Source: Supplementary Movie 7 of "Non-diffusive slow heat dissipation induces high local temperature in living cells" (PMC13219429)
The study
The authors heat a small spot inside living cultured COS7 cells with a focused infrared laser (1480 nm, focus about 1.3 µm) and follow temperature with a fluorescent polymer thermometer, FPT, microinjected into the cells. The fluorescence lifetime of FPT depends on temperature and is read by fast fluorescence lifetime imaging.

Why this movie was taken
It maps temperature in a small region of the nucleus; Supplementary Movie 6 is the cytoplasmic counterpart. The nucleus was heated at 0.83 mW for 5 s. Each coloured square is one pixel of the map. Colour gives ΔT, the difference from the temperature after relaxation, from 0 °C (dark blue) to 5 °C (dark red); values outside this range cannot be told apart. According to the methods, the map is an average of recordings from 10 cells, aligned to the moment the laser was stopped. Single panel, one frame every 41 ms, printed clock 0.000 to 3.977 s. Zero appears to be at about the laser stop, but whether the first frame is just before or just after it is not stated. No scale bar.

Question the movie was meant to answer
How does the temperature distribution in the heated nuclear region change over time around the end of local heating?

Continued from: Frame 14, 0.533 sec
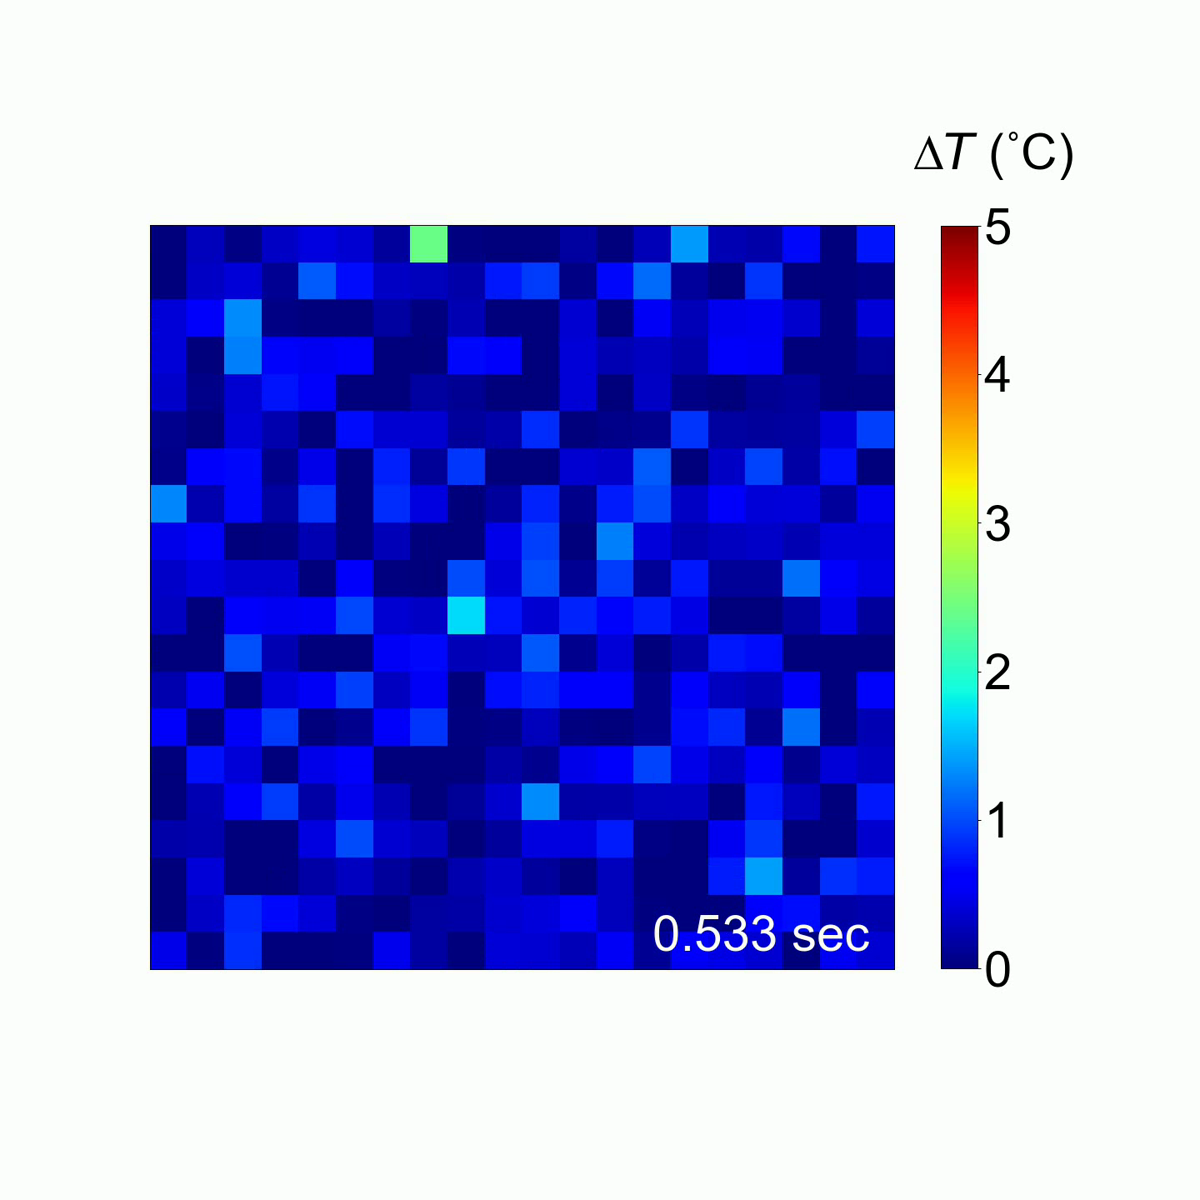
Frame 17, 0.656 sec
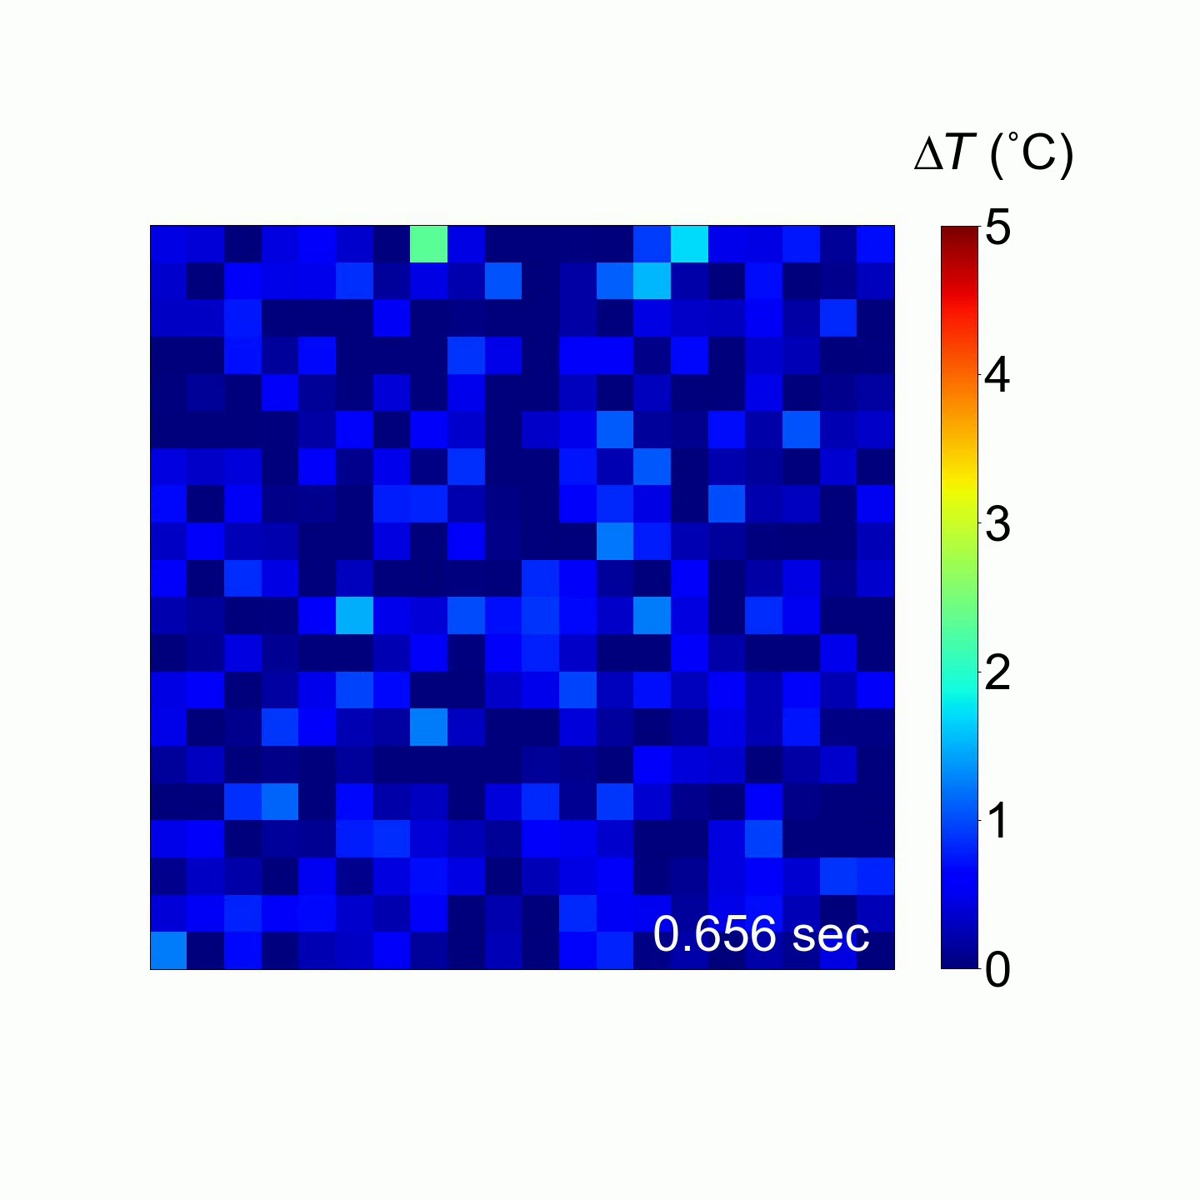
The nucleus is close to its relaxed temperature but has not reached it, and it goes on cooling slowly. Single frames hide this, because spots of about 1–1.7 °C turn up around the focus at 0.574 and 0.615 s and differ from frame to frame. Averaged over the core, the heated nucleoplasm falls from about 0.66 to 0.42 °C by 0.656 s, and over this interval it exceeds the periphery by about 0.3 °C. No equally sized patch elsewhere is as warm. The periphery slips from about 0.27 to 0.22 °C.

Whatever sustains the slow local signal, whether gradual heat release or recovery or exchange of FPT, is therefore still at work, at about a quarter of its size at 0.123 s. Even a complete return would not prove the nucleoplasm unchanged: ΔT is measured against the relaxed state, so a permanent lifetime shift at the focus could be subtracted out. The edge spot still at 2–3 °C complicates this, because a fixed offset, as I proposed, should cancel if each spot has its own reference.

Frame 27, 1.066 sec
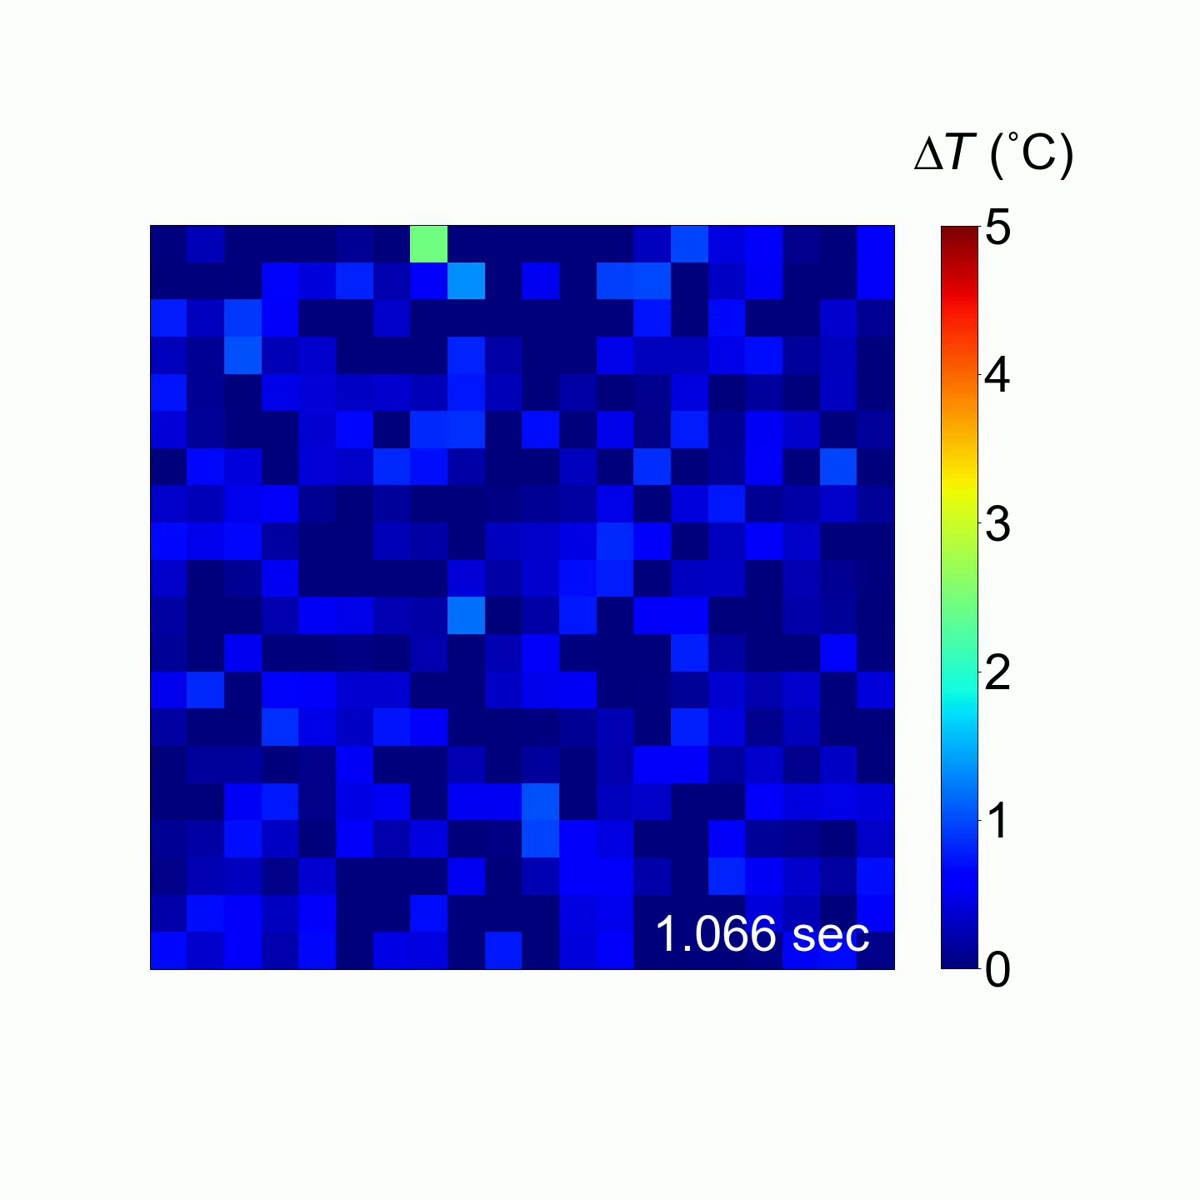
The nucleus continues to cool, slowly, over these 0.4 s. The periphery goes from about 0.24 to 0.18 °C and the share of the map at zero rises from about 30 to 36%. The heated nucleoplasm falls from about 0.6 to 0.3 °C on average and stays about 0.25 °C above the periphery, warmer than any equally sized patch elsewhere. The spots near 1–1.5 °C that come and go around the focus at 0.738, 0.943 and 0.984 s, like the lull at 0.861 s, are mostly lifetime noise: nucleoplasm with no further laser input should not rewarm and cool within one or two frames.

The nucleus thus has a second, slower phase of local relaxation, weaker than the first and lasting at least to about 1 s. It could be remaining heat, or FPT recovering or being exchanged. The edge spot still reads about 2–3 °C without decaying, so it is unlikely to be stored heat; contrary to my last note, a fixed offset could survive referencing spot by spot if that spot's reference value is itself wrong.

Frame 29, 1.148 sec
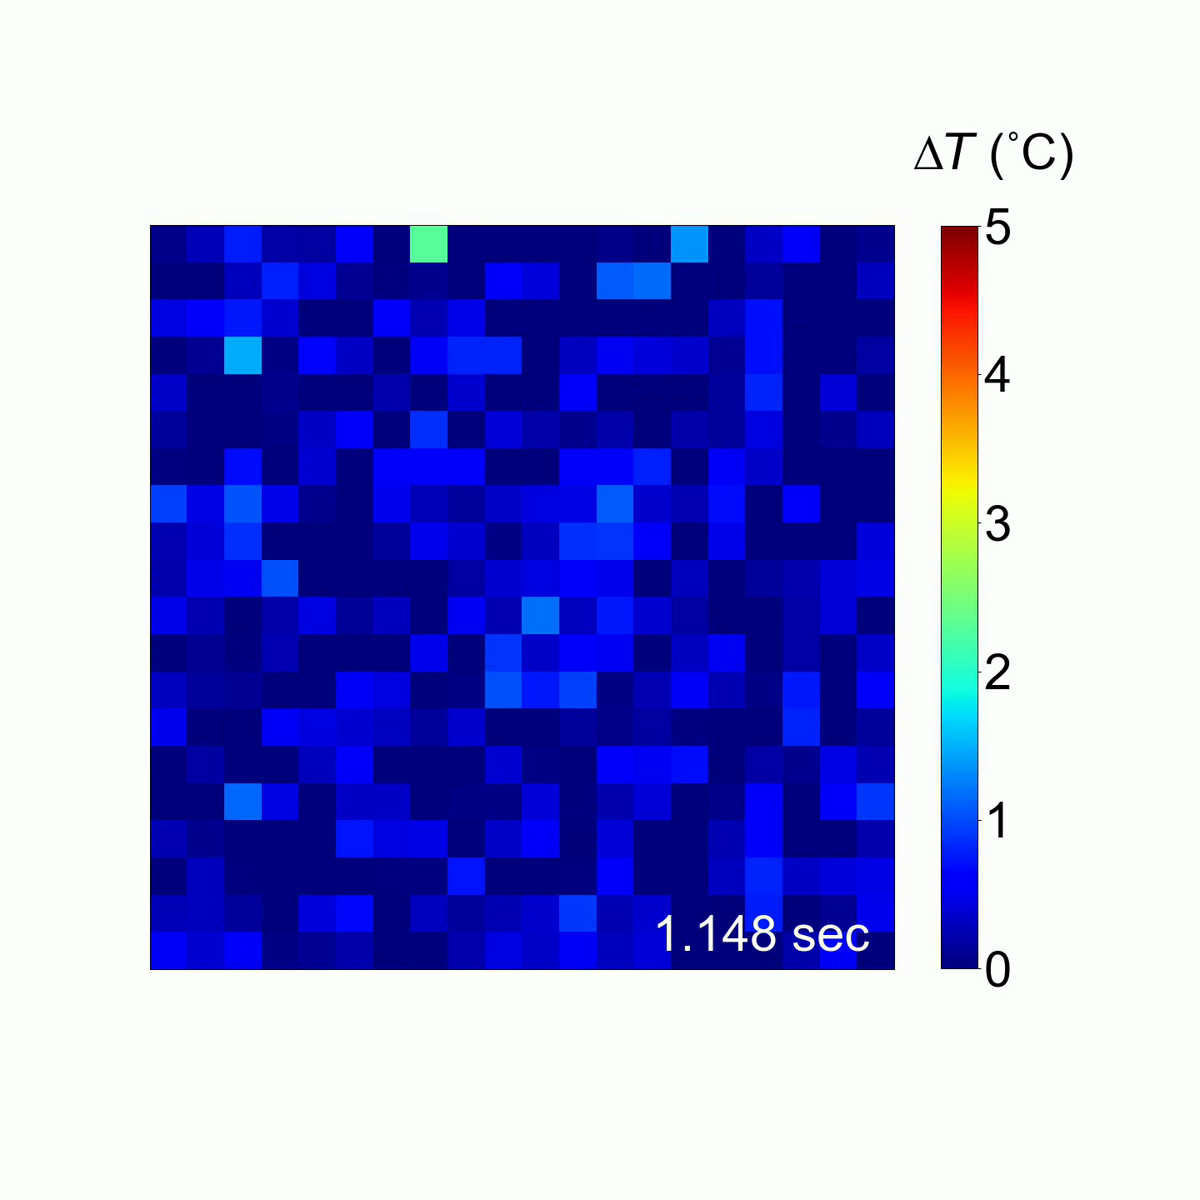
The nucleus stays close to its relaxed temperature, with no cooling or rewarming large enough to measure over these 80 ms. A few spots near the focus read about 1–1.2 °C at 1.107 s, and a looser group there reads roughly 0.5–1.2 °C at 1.148 s. The warmest spots change between frames, and scattered peripheral ones reach about 1.4 °C, so none of them alone is evidence of heat.

Together they are. The heated nucleoplasm averages about 0.4 °C against roughly 0.13 °C for the periphery, an excess of about 0.3 °C with an error near 0.1 °C, in line with the slow tail I described. Slow exchange of affected FPT or a lingering change in its surroundings would be at least as plausible as stored heat, and these frames cannot separate them.

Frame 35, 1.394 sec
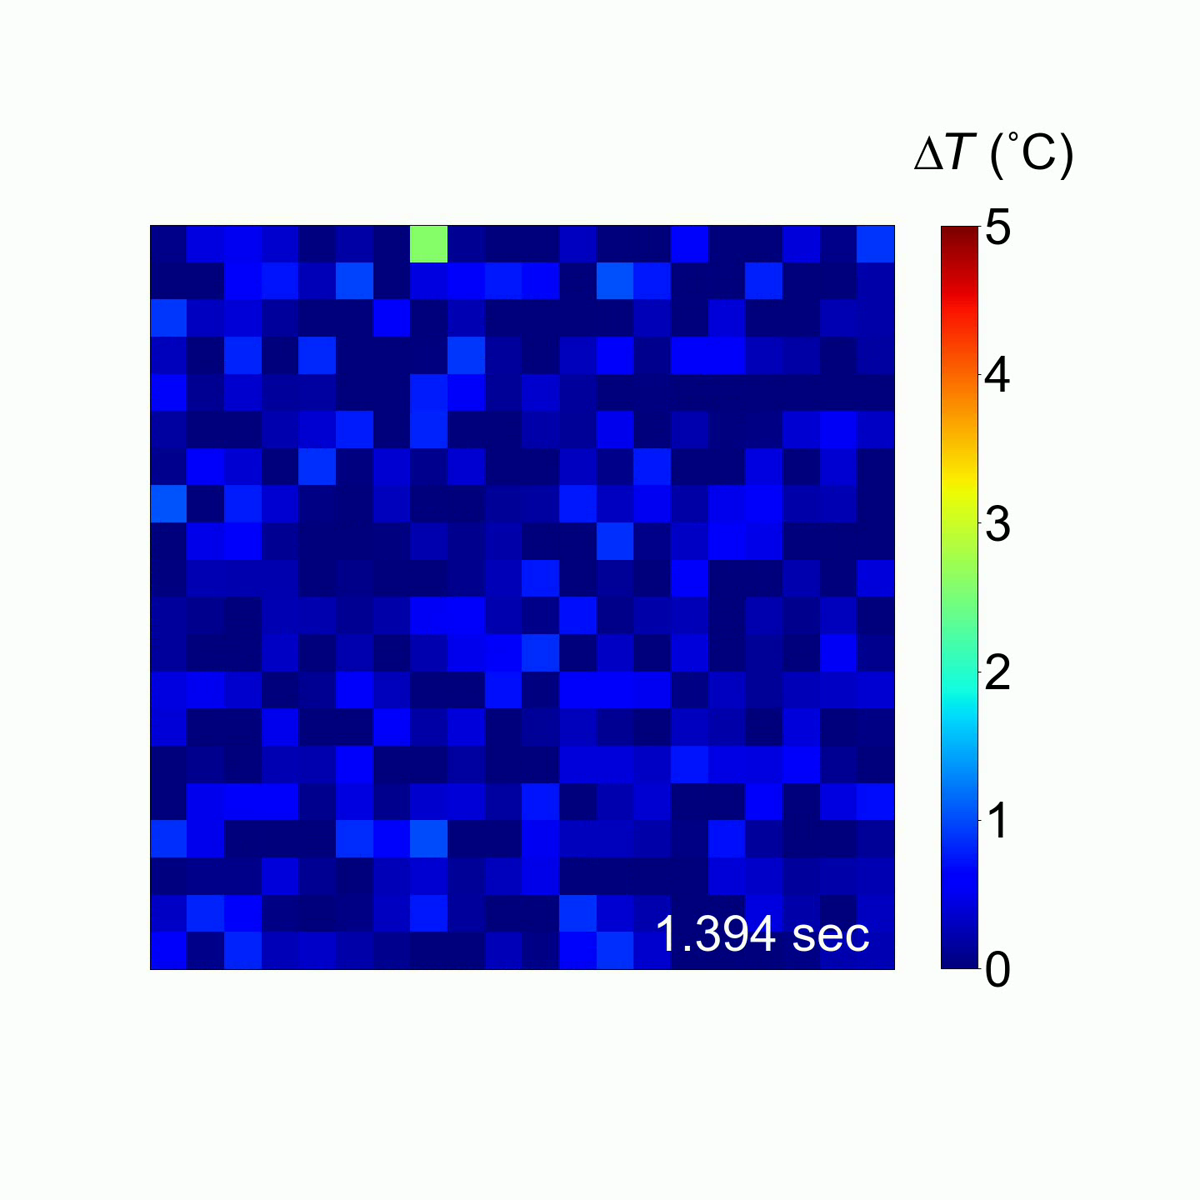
The nucleus stays near its relaxed temperature, and any cooling over about 0.2 s is too small to see frame by frame. Near the focus, adjoining spots read roughly 0.5–1 °C at 1.230 s and 0.8–1.3 °C at 1.271 s. Only a faint group near 0.5–0.7 °C is left at 1.353 s, and by 1.394 s the nucleoplasm there hardly stands out by eye. These swings are mostly lifetime noise, since no laser input remains to rewarm the nucleus.

On average the heated nucleoplasm still exceeds the periphery by about 0.2 °C, less than around 1 s, and remains the warmest patch of its size. A few peripheral spots, one reading about 0.8–1.8 °C in every frame here, recur too, probably from small errors in their reference values. Such errors affect single spots, however, and do not explain a whole patch at the focus that keeps weakening. Whether that weakening is retained heat or a fading change in FPT or its surroundings, these maps cannot tell.

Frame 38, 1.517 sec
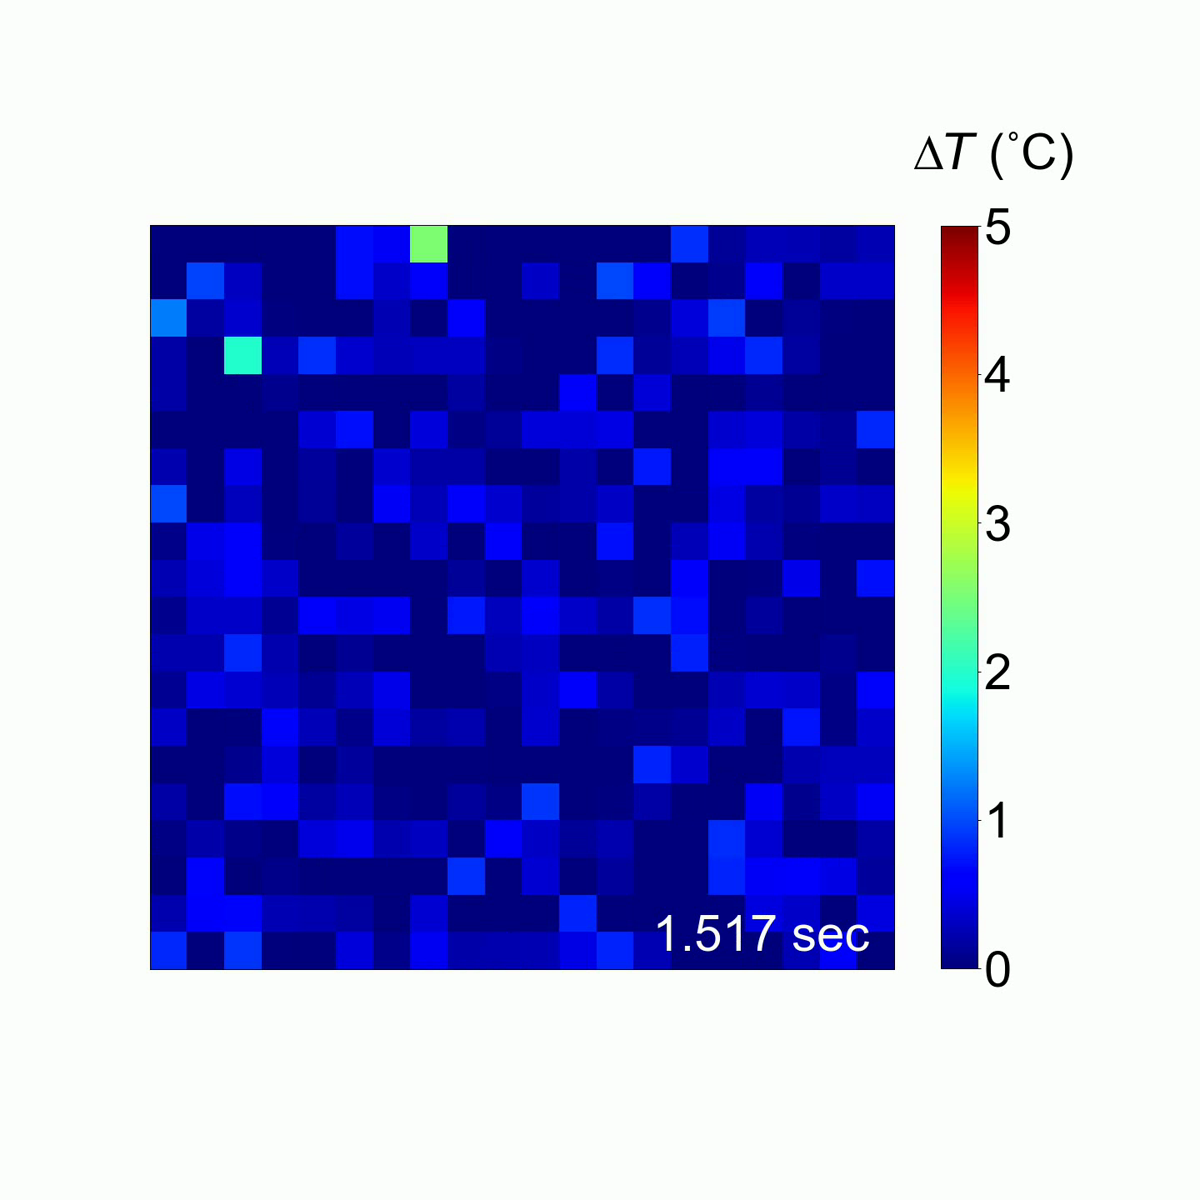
The nucleus remains near its relaxed temperature, with no cooling or rewarming large enough to measure over these 0.12 s. A few adjoining spots near the focus read about 0.5–0.9 °C at 1.435 s and up to about 1 °C at 1.476 s. By 1.517 s only scattered ones near 0.5–0.9 °C are left, comparable to others across the patch. The heated nucleoplasm averages less than 0.1 °C above the periphery here, below its level just before, which is within what noise in three frames allows for a slowly fading excess.

One peripheral spot climbs from about 0.8 to 2 °C across these frames, but its neighbours stay near zero. Real heat would conduct into the adjacent nucleoplasm within a frame, so this rise is most likely lifetime noise, probably on top of a reference error. The persistently high edge spot also dips to about 1.6 °C and returns to 2.5 °C, which fits a fixed offset plus noise approaching 1 °C in the poorest spots. Even a rise lasting several frames in one spot is therefore weak evidence for local heating.

